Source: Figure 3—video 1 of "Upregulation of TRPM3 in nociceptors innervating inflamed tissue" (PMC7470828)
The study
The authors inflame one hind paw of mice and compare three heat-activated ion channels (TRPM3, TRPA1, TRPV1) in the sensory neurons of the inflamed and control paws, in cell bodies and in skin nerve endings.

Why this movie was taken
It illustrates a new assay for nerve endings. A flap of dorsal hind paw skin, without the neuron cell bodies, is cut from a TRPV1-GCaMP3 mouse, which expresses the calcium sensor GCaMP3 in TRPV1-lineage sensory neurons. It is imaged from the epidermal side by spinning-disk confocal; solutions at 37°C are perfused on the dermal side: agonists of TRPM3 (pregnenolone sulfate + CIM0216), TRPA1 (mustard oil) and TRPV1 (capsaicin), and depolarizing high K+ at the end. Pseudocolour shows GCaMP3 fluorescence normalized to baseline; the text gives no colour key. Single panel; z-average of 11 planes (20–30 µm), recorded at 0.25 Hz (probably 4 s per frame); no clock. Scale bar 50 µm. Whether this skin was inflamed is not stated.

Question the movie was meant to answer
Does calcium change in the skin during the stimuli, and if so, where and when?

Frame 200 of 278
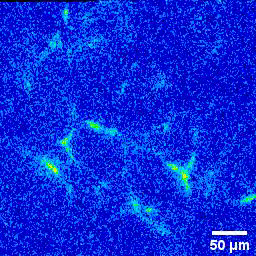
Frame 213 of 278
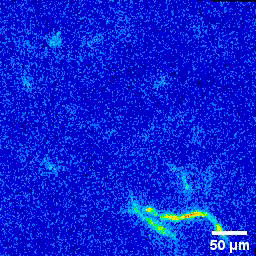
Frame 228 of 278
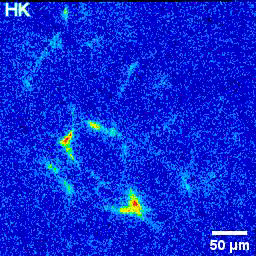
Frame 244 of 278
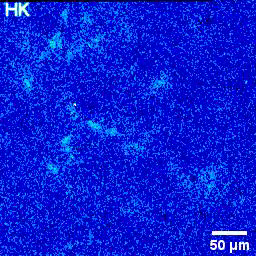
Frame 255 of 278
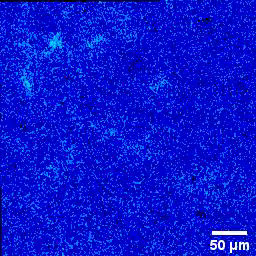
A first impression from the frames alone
A fibre's strongest calcium signal comes without a marked stimulus and it then fails to answer high K+. Seen: the wavy fibre is weak to moderate under capsaicin (159-167), then becomes the strongest structure in an otherwise fading field (213-214) with no label shown. It is near baseline at 222 and does not rise under HK (228-244), while the adjoining three-armed structure does. Inference: it may have fired a late burst or had TRPV1 reopened by residual capsaicin, then entered inactivation or depolarization block. It could also have left focus. A late, isolated discharge followed by unresponsiveness would be unusual for a fibre expected to depolarize in high K+.

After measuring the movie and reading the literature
Late nerve-fibre calcium burst, then no potassium response
In one piece of mouse skin, two adjoining nerve fibres gave their brightest calcium signal after the capsaicin label had ended and then did not respond to high potassium; similar behaviour of other endings is already plotted in the paper, and the cause is untested.

What cannot be tested comes first: there is one movie, one event and one K+ pulse, with no blocker, raw stack or solution log. The timing is seen; the cause is not.

Two adjoining nerve fibres in isolated mouse skin give their strongest calcium signal after the capsaicin label has ended and then fail to rise in high K+. The wavy fibre reaches index 91 under capsaicin and 142 at frame 215, returns to baseline by 221-223, and stays there while the joined three-armed structure rises to 170. My first measurement of the converging fibre contradicted the reader (capsaicin 119.5, late 112, high K+ 55). Split along its length, only the part nearest the three-armed structure does so; the distal part gives 114 under capsaicin, 127 late, and no K+ rise. Drift, duplicate frames and general focus loss do not explain it.

The event is not isolated in time. Of 26 capsaicin-responsive spots, 25 show a prominent label-free peak after the capsaicin label, against 1 of 26 in an earlier quiet window. The tail of the wavy fibre also fires at 192 and earlier at 42 and 66. So the late event is best read as the last of several post-capsaicin discharges, driven perhaps by residual capsaicin or propagated spikes.

Against calling it wholly ordinary, K+ silence is rare in this field: 21 of 26 spots rise by 18 or more, and the four spots whose late signal exceeds capsaicin are all silent. These four lie on two touching fibres, so they are one observation. That fits silencing by the burst, and equally a fibre type lacking usable calcium channels. Calcium had recovered before K+ arrived, which does not favour lasting depolarization.

The paper reports the kind. Its authors state that endings did not always respond robustly to high K+ after agonist responses, and propose absent or inactivated voltage-gated calcium channels. Fig. 4B shows one ending with its largest peaks after capsaicin and little in K+, and another with no K+ response; Fig. 3C ROI 1 has an unlabelled second peak. This fibre is neither traced nor, in the passages read, mentioned. Late capsaicin firing is known in meningeal fibres, and capsaicin lowers CaV2.2 function in sensory terminals.

A side finding deserves checking with the authors' data: the Fig. 3B panel called HK+ resembles unlabelled frames 192-198. Three structures bright in it never exceed 65 in frames 222-253, and ROI 3, dim in it, reaches 193. Movie labels and figure bars also differ in length and start.

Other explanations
1. The late burst itself silenced the fibres (reader's idea: inactivation or depolarization block), about 0.2, within the family. For: 4 of 4 late-maximal spots lack an HK rise; rho -0.44, p 0.026 over 26 spots; the short beam that burst with them (late 116) rises by only 15. Against: one shared event; wavy fibre calcium back at baseline before K+; ROI 1 spot (54,170) has late signal >=70% of its maximum and still an HK rise 60% of maximum, though that is a decaying signal. My earlier argument that a co-bursting branch still answers K+ is withdrawn: its rise is small and may be bleed from the three-armed structure.

2. Never able to answer K+ (no voltage-gated Ca channels there, or K+ poorly delivered), 0.4, within the family. For: authors' first explanation. Against: neighbours answer strongly; K+ given once.

3. Focus or drift, 0.07. For: thin fibre, raw stacks absent. Against: shift <=0.1 px, bright patches level, wavy signal gone before K+.

4. Unlabelled stimulus or wrong labels, 0.1. For: labels last about 22 frames, Fig. 3C bars about 31; figure A1 starts near frame 85, movie MO at 100; figure V1 ends near 183, movie CAPS at 169 (positions read by eye). Against: 207-217 lie outside both.

5. High K+ reaching this fibre early, 0.03. Against: signal ends at 219, others begin at 223-224.

Unassigned 0.1.

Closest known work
Nearest: PMC7470828 (source, opened): same assay, K+ non-responders explained, post-V1 peaks plotted in Fig. 3C and 4B. Left as new: this particular two-fibre event, and that in this movie the silent spots are the late-maximal ones (4 of 4).

PMC4516892 (opened, passages): capsaicin firing in rat meningeal fibres lasting at least 5-6 min, late responder at 240 s, short responses of about 20 s; attributed to asynchronous fibres and slow TRPV1 desensitization. Differs: electrical recording, capsaicin still present, no K+ test.

PMC9761886 (opened, passages): 2 min capsaicin lowers surface CaV2.2 and N-type Ca entry in DRG terminals. Differs: culture, longer wait (60 min protocol).

PMC8425970 (opened, passages): CaV2.2 contributes to capsaicin calcium signals in TRPV1 skin endings in vivo; capsaicin then KCl in cultured neurites. No late burst in the passages read.

PMC7845021, PMC5198041: search hits, not opened.

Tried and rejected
Rejected: noise, duplicated frames, lateral drift, general focus loss. My own first verdict that the converging fibre fails the claim was rejected after splitting its path. My first count of HK responders (38 of 42) used a window without subtracting the pre-HK level, so slow bright patches counted as responders; a check replaces it. Wave direction along the wavy fibre: tail leads by about 3 frames, rest within 1-2 frames, too coarse to call. Pixel noise as a proxy for resting brightness was uninformative. A check returned nothing and was rerun as a check. Frame interval unsettled: 0.25 Hz gives 4 s, the 30 s bar of Fig. 3C about 1.2 s, so durations are in frames.

